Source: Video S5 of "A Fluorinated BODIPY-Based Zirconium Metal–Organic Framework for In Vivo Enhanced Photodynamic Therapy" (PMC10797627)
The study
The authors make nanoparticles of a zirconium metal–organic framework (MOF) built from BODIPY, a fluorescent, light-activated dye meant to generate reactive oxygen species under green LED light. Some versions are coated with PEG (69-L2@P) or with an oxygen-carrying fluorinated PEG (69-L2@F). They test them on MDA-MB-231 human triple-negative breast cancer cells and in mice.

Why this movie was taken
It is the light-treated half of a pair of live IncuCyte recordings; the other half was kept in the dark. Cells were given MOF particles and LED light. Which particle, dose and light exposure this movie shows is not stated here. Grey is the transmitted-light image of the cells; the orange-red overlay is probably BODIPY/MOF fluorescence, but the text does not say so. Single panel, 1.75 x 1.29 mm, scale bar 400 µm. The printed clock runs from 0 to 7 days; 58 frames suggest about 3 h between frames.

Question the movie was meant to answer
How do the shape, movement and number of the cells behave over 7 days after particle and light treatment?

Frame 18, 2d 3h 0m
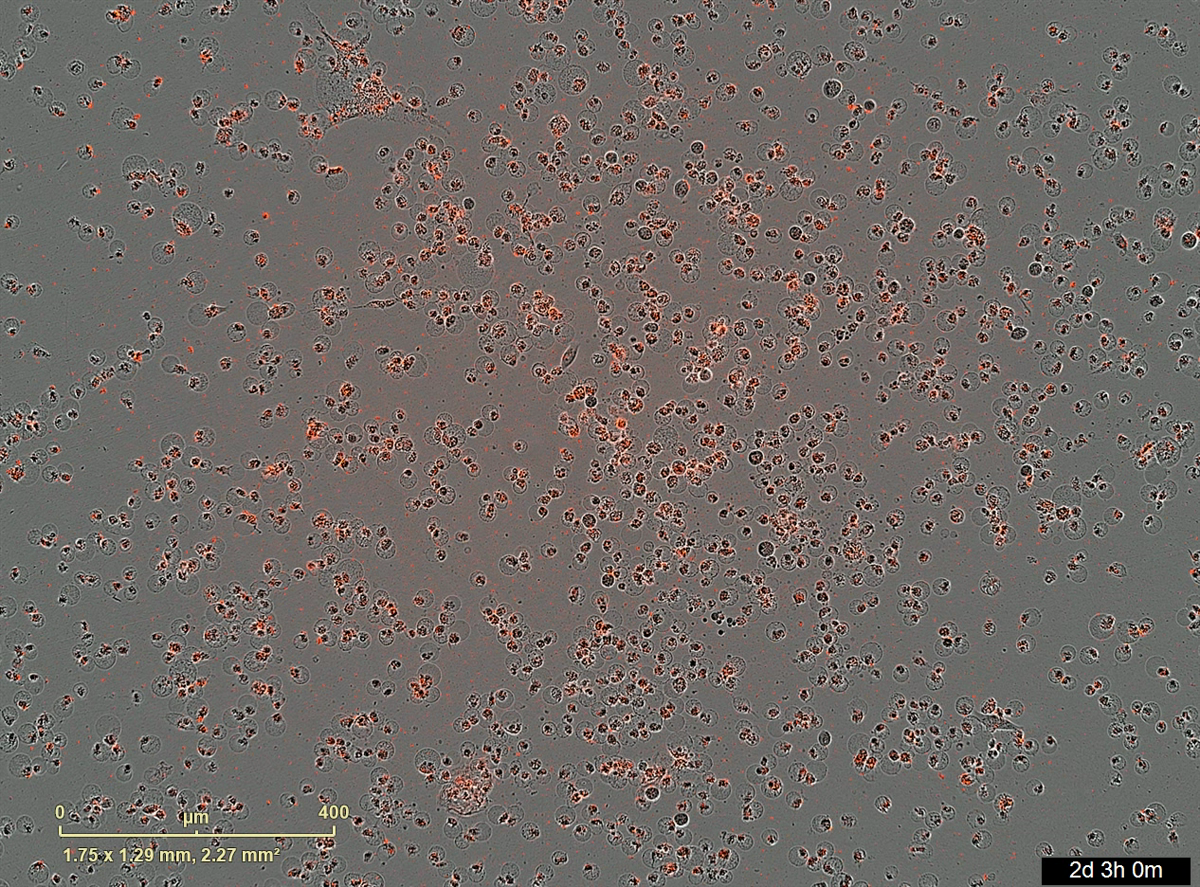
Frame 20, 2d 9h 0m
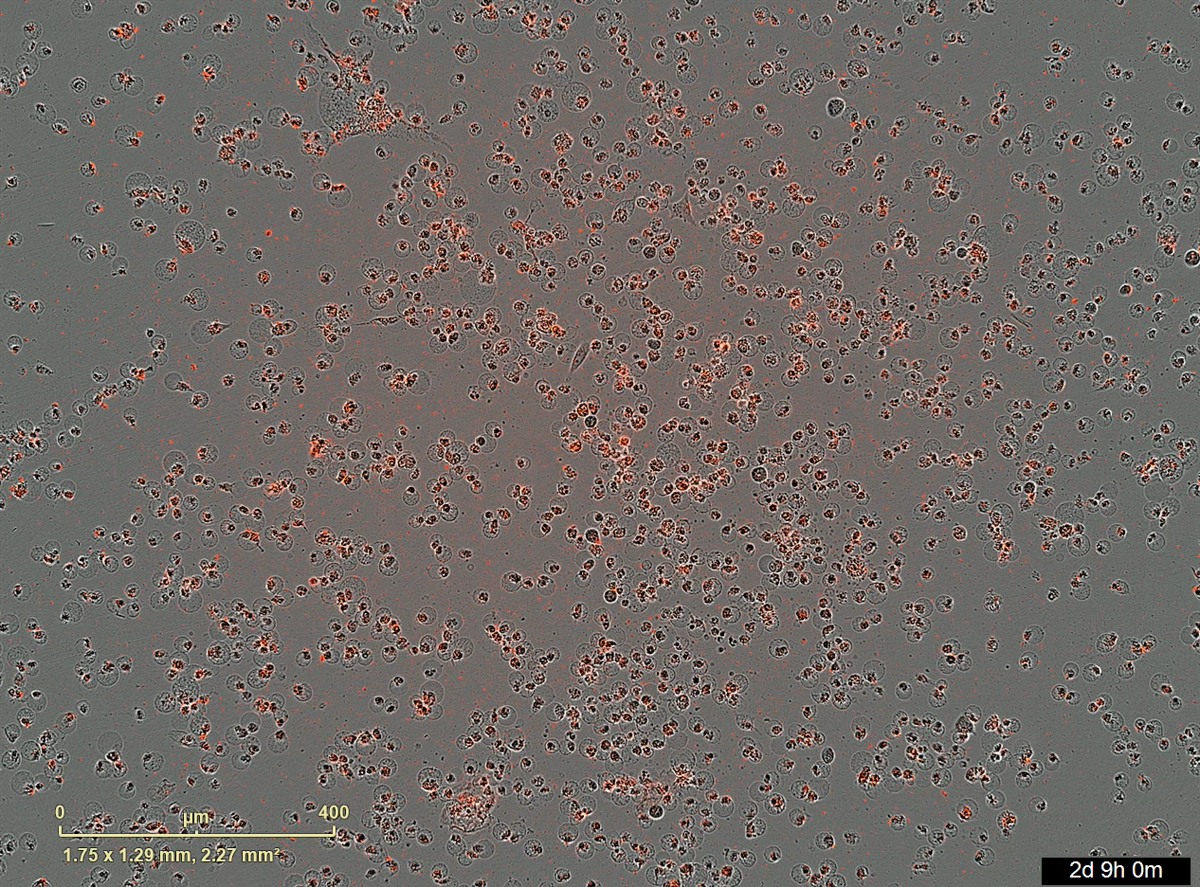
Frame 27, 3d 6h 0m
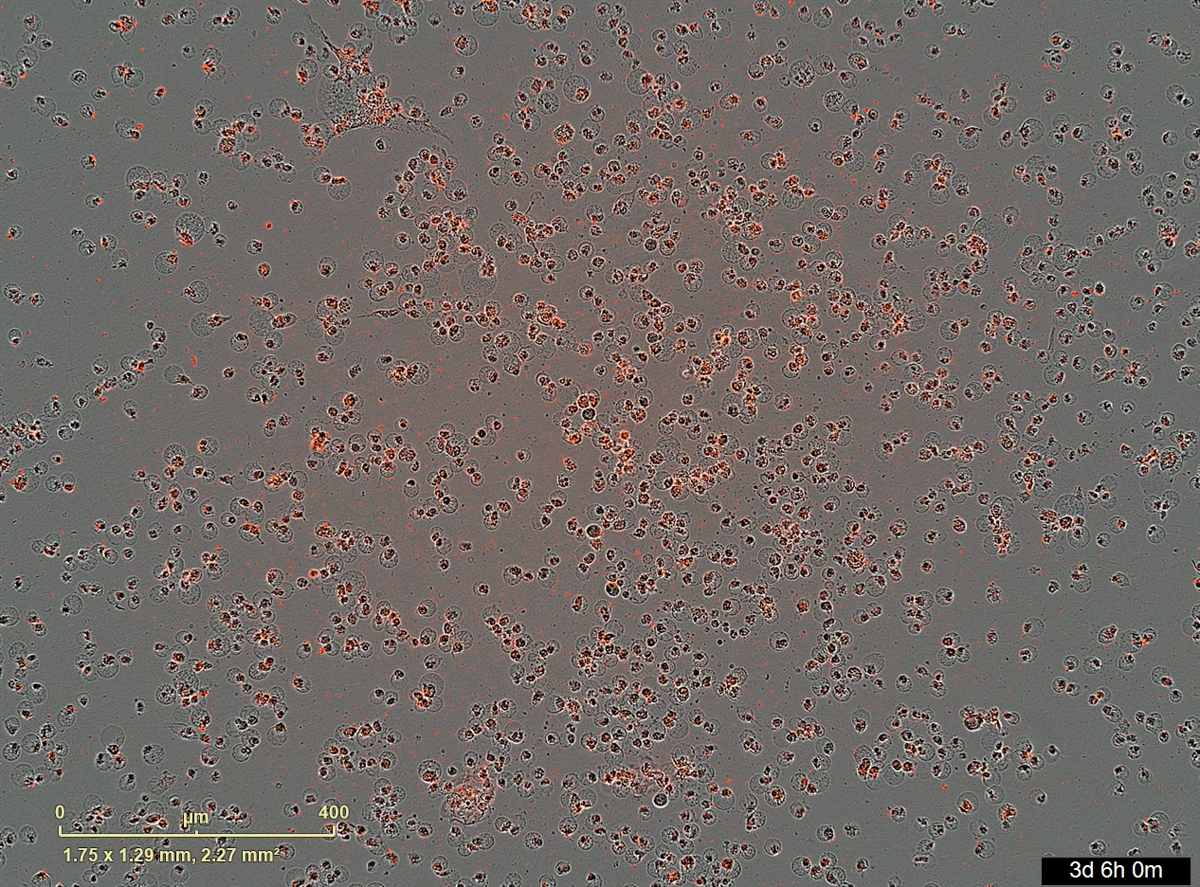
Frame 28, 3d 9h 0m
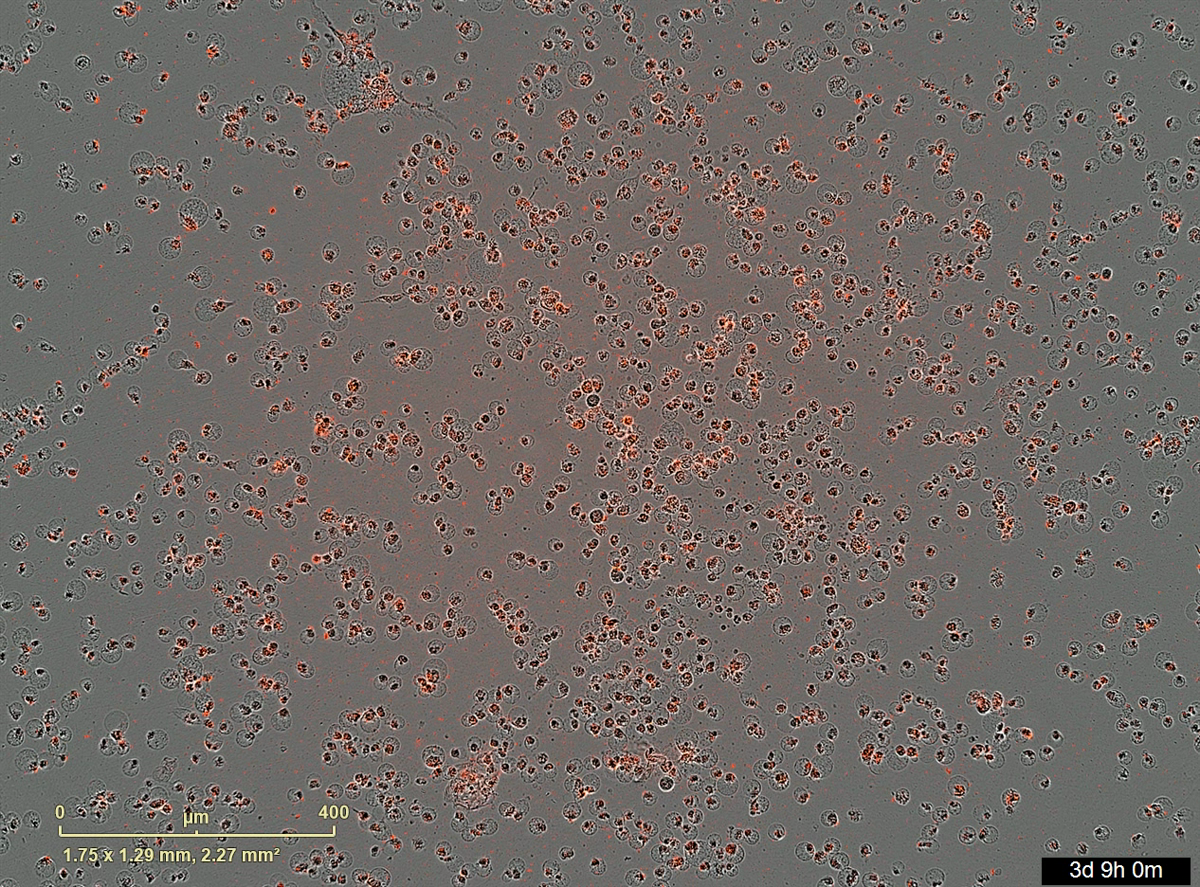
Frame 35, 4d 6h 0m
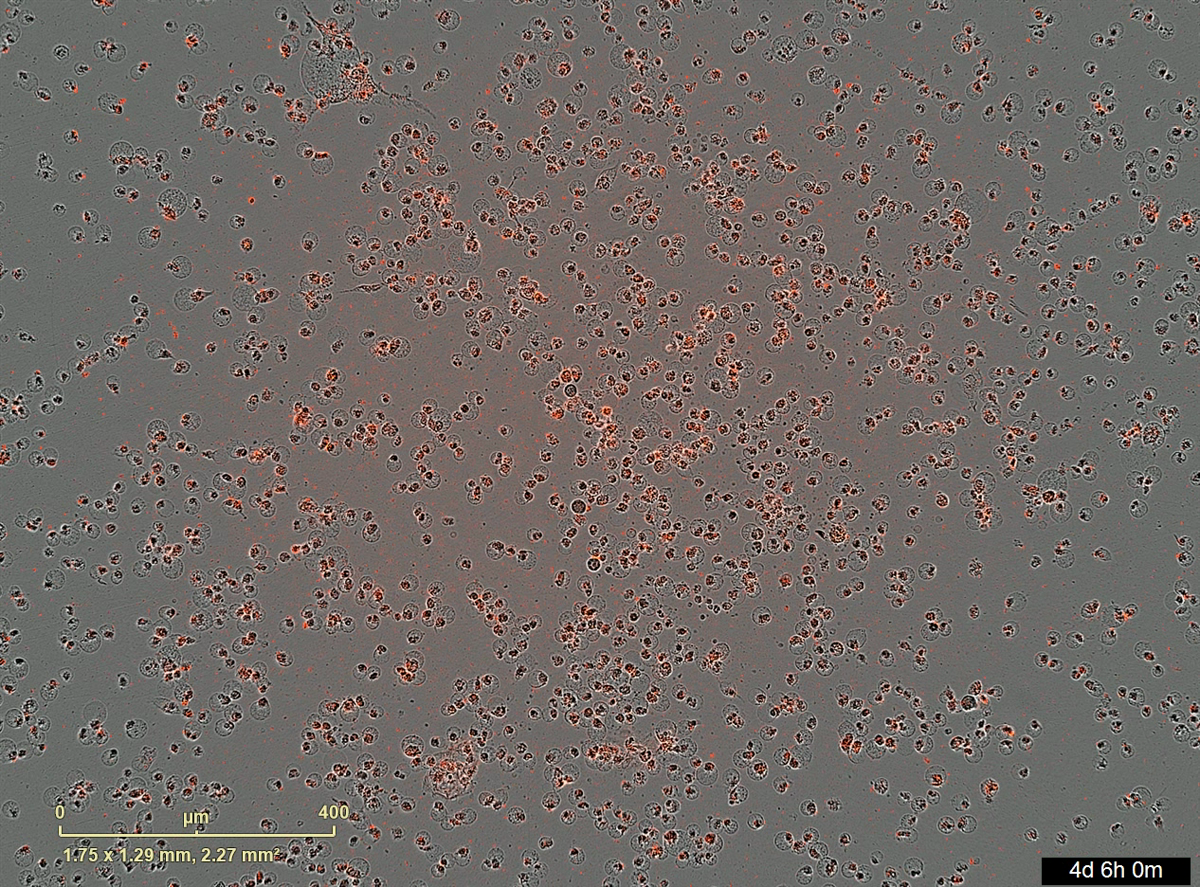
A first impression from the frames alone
Three distant survivors fail within about 6 h of each other, two days after the main collapse. Seen: the three-cornered cell is spread at 72 h and rounded beside a droplet at 75 h. The central spindle is slender at 75 h and gone by 78 h, with a fresh ballooned body nearby. The lower-right crawler is last elongated at 75 h and stays round from 78 h. All three had kept adhesion or motility for 1-2 days among corpses. Inference: independent slow failures from unequal damage would be expected to scatter in time, so the clustering hints at a shared second trigger. Candidates are another light exposure near 72 h, medium exhaustion or acidification, toxic products from corpses, or a common delay from damage to loss of ATP. With only three cells, chance is a real alternative, and the link from spindle to corpse is probable, not proven.

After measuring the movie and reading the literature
Two survivors fail together; third keeps moving
Of three late-surviving cancer cells said to fail together about two days after light treatment, two did so within two frames of each other, but the third kept moving for about 18 more hours, and only 2 of 15 scored late deaths fell in that window.

Most cells in this field collapse between 24 and 27 h. The claim was that three survivors then failed together around 72-78 h, hinting at a second trigger. The decisive tests, replicate wells and an illumination or medium log, cannot be run from these files.

Two of the three cells did fail together. The three-cornered cell is spread to 72 h and is a round body with a droplet at 75 h, then debris. The spindle is elongated to 75 h and its site is empty at 78 h, with a ballooned body nearby.

The third did not. The lower-right migrant had rounded at 57 and 72 h and elongated again, so rounding is part of its movement. After 78 h it stays compact but keeps shifting and deforming; its local change stays about ten times the field median until 96 h, then drops. Some of that signal may come from corpses it pushes, and motion is my only evidence that it lived.

Among 15 losses scored by eye, 11 fall between about 48 and 66 h, 2 at 75-78 h and 2 at about 96-99 h; three round cells outlast 111 h. A first automatic count missed the visible failures and was replaced by a shift-tolerant one that finds both. It shows activity falling from 28 sites at 54-57 h to 4-6 at 69-78 h, with no burst. The later peak at 78-81 h is displaced corpses.

Two facts go against me. The pair is isolated, with no other loss scored between 66 and 96 h, and 2 of the 3 clearly spread cells left at 72 h failed within two frames. Chance can do this: if failures are equally likely over 60-99 h, two given cells coincide this closely in 22% of draws and some pair of three in 55%. That hazard is assumed.

The dark well shows no step then, but it was another plate. The methods describe one 10 min light exposure, and Figure S38b shows bulk death rising over days without an isolated step.

Seen: two coincident failures, one cell that outlasts them, scattered losses. Inferred: independent late deaths. Untested: why any of these cells died; a slow toxic background is not excluded.

Variable death times after one insult (PMC4461398) and moving MDA-MB-231 survivors of photodynamic treatment (PMC6895962) are known. What remains new is the timing in this one well.

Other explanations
1. Second light exposure near 72 h, about 2%: methods give one exposure; migrant and round cells do not respond. The mouse work did repeat LED on days 2 and 4, but that is a different experiment.
2. Medium exhaustion or acidification, about 3%: no step in the denser dark well, a separate plate, so indirect.
3. Toxic products from corpses or bystander signal, about 7%: could raise a background hazard, but predicts no particular hour; untested.
4. Common delay from damage to energy loss, about 3%: losses span about 50 h; a delay specific to spread cells is not excluded.
5. Mechanical disturbance: field-wide shifts at 78-81, 102-105, 120-126 and 147-150 h follow the two failures, so cannot cause them.

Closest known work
Nearest opened: PMC4461398 (passages): time of death varies between cells after TRAIL, over hours; different trigger. PMC6895962 (passages): MDA-MB-231 surviving ALA photodynamic treatment grow and migrate more; same cell line, no late synchronous death. PMC13370859 (passages): Ru-BODIPY in MDA-MB-231, about 800 min; no late survivors in the passages read. PMC10797627 (source): bulk death only. PMC4496347, PMC6829494, PMC8533914 not opened, abstract openings only: bystander death after photodynamic injury. Left as new: only the timing of individual survivors in this one well, which is not a new kind of result.

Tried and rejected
First step detector: missed both visible failures, so its low counts at 69-78 h are not used. Replaced by the shift-tolerant test, which finds both. A call failed on a missing library. Scale-bar sites in a check discarded. Motion-selected sites can miss quiet deaths and overweight dense areas.

